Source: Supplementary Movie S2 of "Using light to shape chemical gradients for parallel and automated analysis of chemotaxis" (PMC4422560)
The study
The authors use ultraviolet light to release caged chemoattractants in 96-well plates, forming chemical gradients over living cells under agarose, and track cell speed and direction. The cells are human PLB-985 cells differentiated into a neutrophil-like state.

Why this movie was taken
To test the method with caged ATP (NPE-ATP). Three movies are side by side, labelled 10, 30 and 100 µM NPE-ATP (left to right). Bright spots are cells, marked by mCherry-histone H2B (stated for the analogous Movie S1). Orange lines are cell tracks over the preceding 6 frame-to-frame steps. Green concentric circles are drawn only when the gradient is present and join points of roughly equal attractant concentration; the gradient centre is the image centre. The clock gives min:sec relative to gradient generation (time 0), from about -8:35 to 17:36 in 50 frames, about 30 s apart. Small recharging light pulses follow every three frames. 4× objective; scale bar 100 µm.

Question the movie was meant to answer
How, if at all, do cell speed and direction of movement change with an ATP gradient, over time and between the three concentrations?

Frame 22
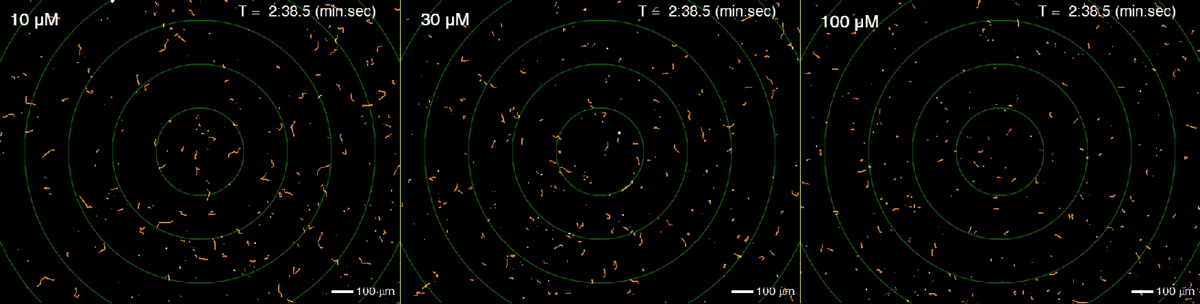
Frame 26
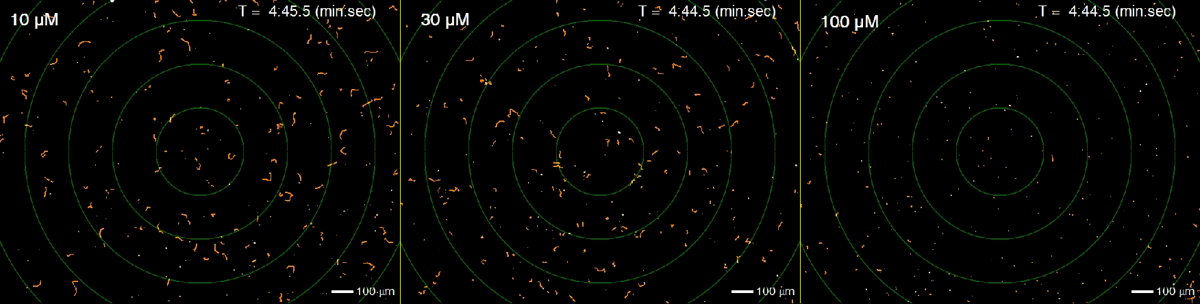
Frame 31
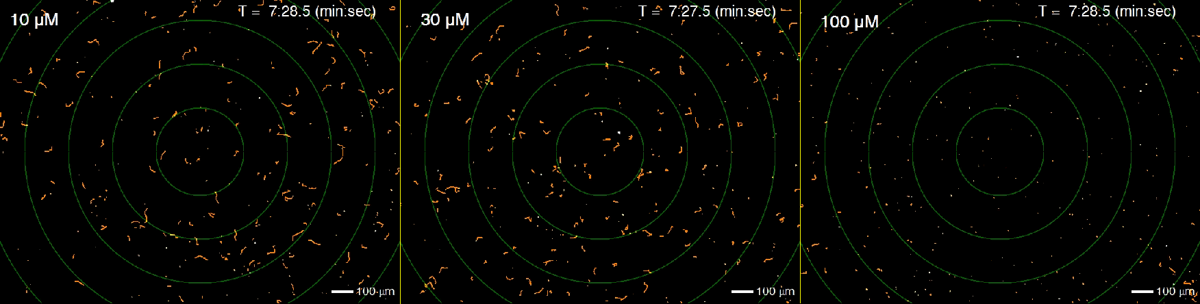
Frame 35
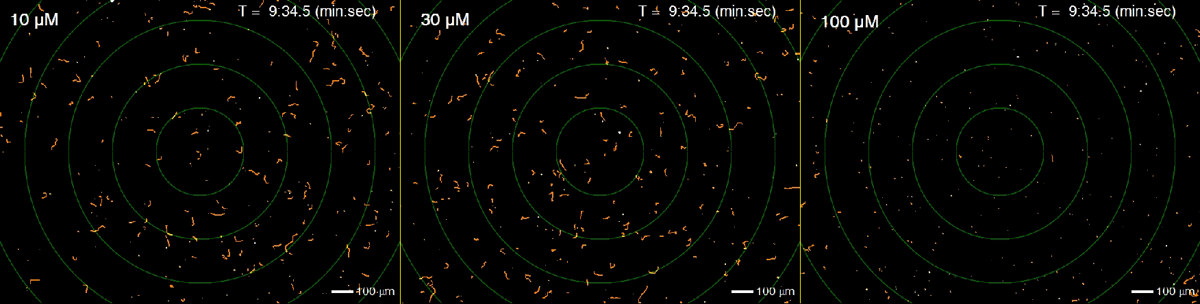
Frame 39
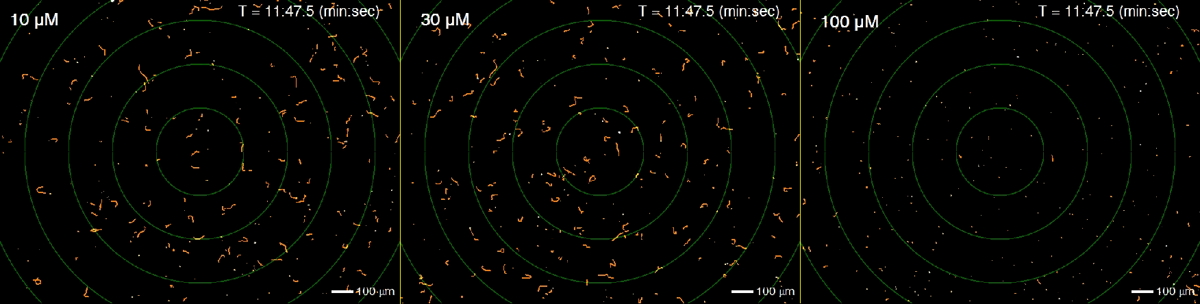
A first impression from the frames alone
Local ATP may not explain the arrest: low-gradient cells at 100 µM stay stopped while peak-gradient cells at 30 µM crawl. Frames: at 100 µM, cells stop from the innermost circle out to the fourth and do not recover. At 30 µM, cells inside the innermost circle, where that well's ATP should peak, regain baseline pace and make loops and runs. Inference: if freed ATP at the fourth circle of the 100 µM well falls below about 30% of its own peak, those cells see no more ATP than the recovered 30 µM cells. Something other than local ATP would then set the outcome. Candidates are a relayed signal from strongly stimulated neighbours, the size of the initial release before the gradient settles, loss of ATP-degrading capacity at high dose, or an uncaging by-product. If the drawn gradient is shallower than that, a simple threshold is enough.

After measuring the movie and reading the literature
Stopped cells probably saw more ATP
In one well per dose, neutrophil-like cells stop across most of the highest-dose well (9 of 365 tracked objects still moving) while cells at the peak of the middle dose crawl (23 of 44), but the paper's own dye calibration suggests the stopped cells saw more ATP than the crawling ones, so nothing beyond a local dose limit is needed.

What cannot be tested comes first. No file measures ATP at each position, none has wells with matched local doses, and none has apyrase, washout or a by-product control. The cause of the arrest is untested, and there is one well per dose in the movie.

The observation holds. In the 100 µM well only 9 of 365 late objects inside the fourth circle are moving, against 220 of 401 before the gradient. In the innermost circle of the 30 µM well 23 of 44 are moving, against 18 of 39 before. Objects are track components, not unique cells. The contrast survives other thresholds. Movie S1, with fMLF, shows no arrest.

The inference is not supported. It needed the fourth circle at 100 µM to have less than about 30% of that well's peak ATP. The paper's caged-dye profile is broad. Read by eye, the fourth circle is at 44% early and 81% late, while the 30 µM centre is equivalent to 30 and 36. The scale bars disagree with the profile's axis, so I tested three scales: the conclusion holds for two. The third treats the movie as the full field, which track matching with Supplementary Fig S7 contradicts.

A local limit also predicts crawling farther out. Fig S7 shows long tracks beyond about the fifth circle of the 100 µM well and almost none inside the fourth. This speaks against well-wide toxicity. In the movie, 9/45 and 5/14 objects move late in the outermost two bins, against 4/70 just beyond the fourth circle.

Some measurements go against this reading. At similar estimated early dose, 7/32 objects move in ring 4.5-5 of the 100 µM well and 1/13 beyond the fifth circle, against 13/28 at the 30 µM centre. So early dose alone does not give one curve. Late moving fraction does fall roughly along one curve with the later, recharged dose, but without overlap between 30 and 100 µM. The one-curve test is therefore only partly met, and a smaller well-level or relayed contribution is not excluded. No outward wave was resolved, but three-minute tracks would hide a fast one. A by-product freed with ATP would give the same map.

The paper reports stopping at high ATP, plots its dose dependence and shows the boundary in Fig S7 without discussing it in the passages read. Eight searches found nothing closer. What is left is a dose estimate for an effect already in the source paper, so the score is low.

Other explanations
Seen for all: location and timing. Untested for all: mechanism. 1. A non-local or well-level contribution added to local dose (relay, or lower ATP breakdown at high dose), about 0.12. For: the early-dose mismatch, 7/32 and 1/13 at 100 µM against 13/28 at the 30 µM centre. Against: needs the early rather than the later dye dose; crawling margin in Fig S7; dense lower-right cells there still crawl. Extent falls in all rings together with no resolved outward wave, but tracks span 3 min, so a fast relay would be missed. 2. NPE by-product acting locally, about 0.08. For: same map as ATP. Against: nothing specific favours it; no control. UV alone is unlikely if, as Methods imply, the pulse was the same in all wells. 3. Initial dose alone fixes arrest, about 0.05. For: fast, persistent arrest inside the fourth circle. Against: the same early-dose mismatch, and ring 5-5.6 goes 1/13 to 5/14 (small numbers). 4. Uniform well-wide toxicity, about 0.01 or less: margin cells crawl. 5. Tracking or display artefact, about 0.01: same measure gives 0.5-0.6 moving before the gradient in the same rings.

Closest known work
PMC4422560 (opened; source, nearest): same arrest at 100 µM, recovery at 30 µM and the spatial boundary in Fig S7; what is left as new is only the conversion of position to estimated dose. PMC4334884 (opened, P2X1 review): P2X1 drives ROCK-dependent myosin phosphorylation and supports neutrophil chemotaxis; not arrest and no dose limit. PMC7372224 (opened for four search terms, no match; otherwise abstract only): swarming with paracrine LTB4, relevant to relay, not to this arrest. PMC5482630 (title and abstract opening only): P2Y2 and neutrophil chemotaxis. Chen 2006 and Isfort 2011 (cited by the source; not opened). Eight searches found nothing closer.

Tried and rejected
Full-field scale: rejected by matching tracks with Fig S7; it is the only scale of three that would favour the first reader early on. Early dose as the sole predictor: came out against (7/32 and 1/13 versus 13/28). Outward wave of stopping: not resolved, extent falls in all rings together, limited by 3-min tracks. Left/right and top/bottom asymmetry beyond the fourth circle at 100 µM: 0.09-0.13, none clear. Single-nucleus tracking was not used because nuclei are 1-3 px and overlaid by tracks, so no speed in µm/min is claimed. The by-eye crop match was not checked by computed registration, because the figure is not available to scripts.

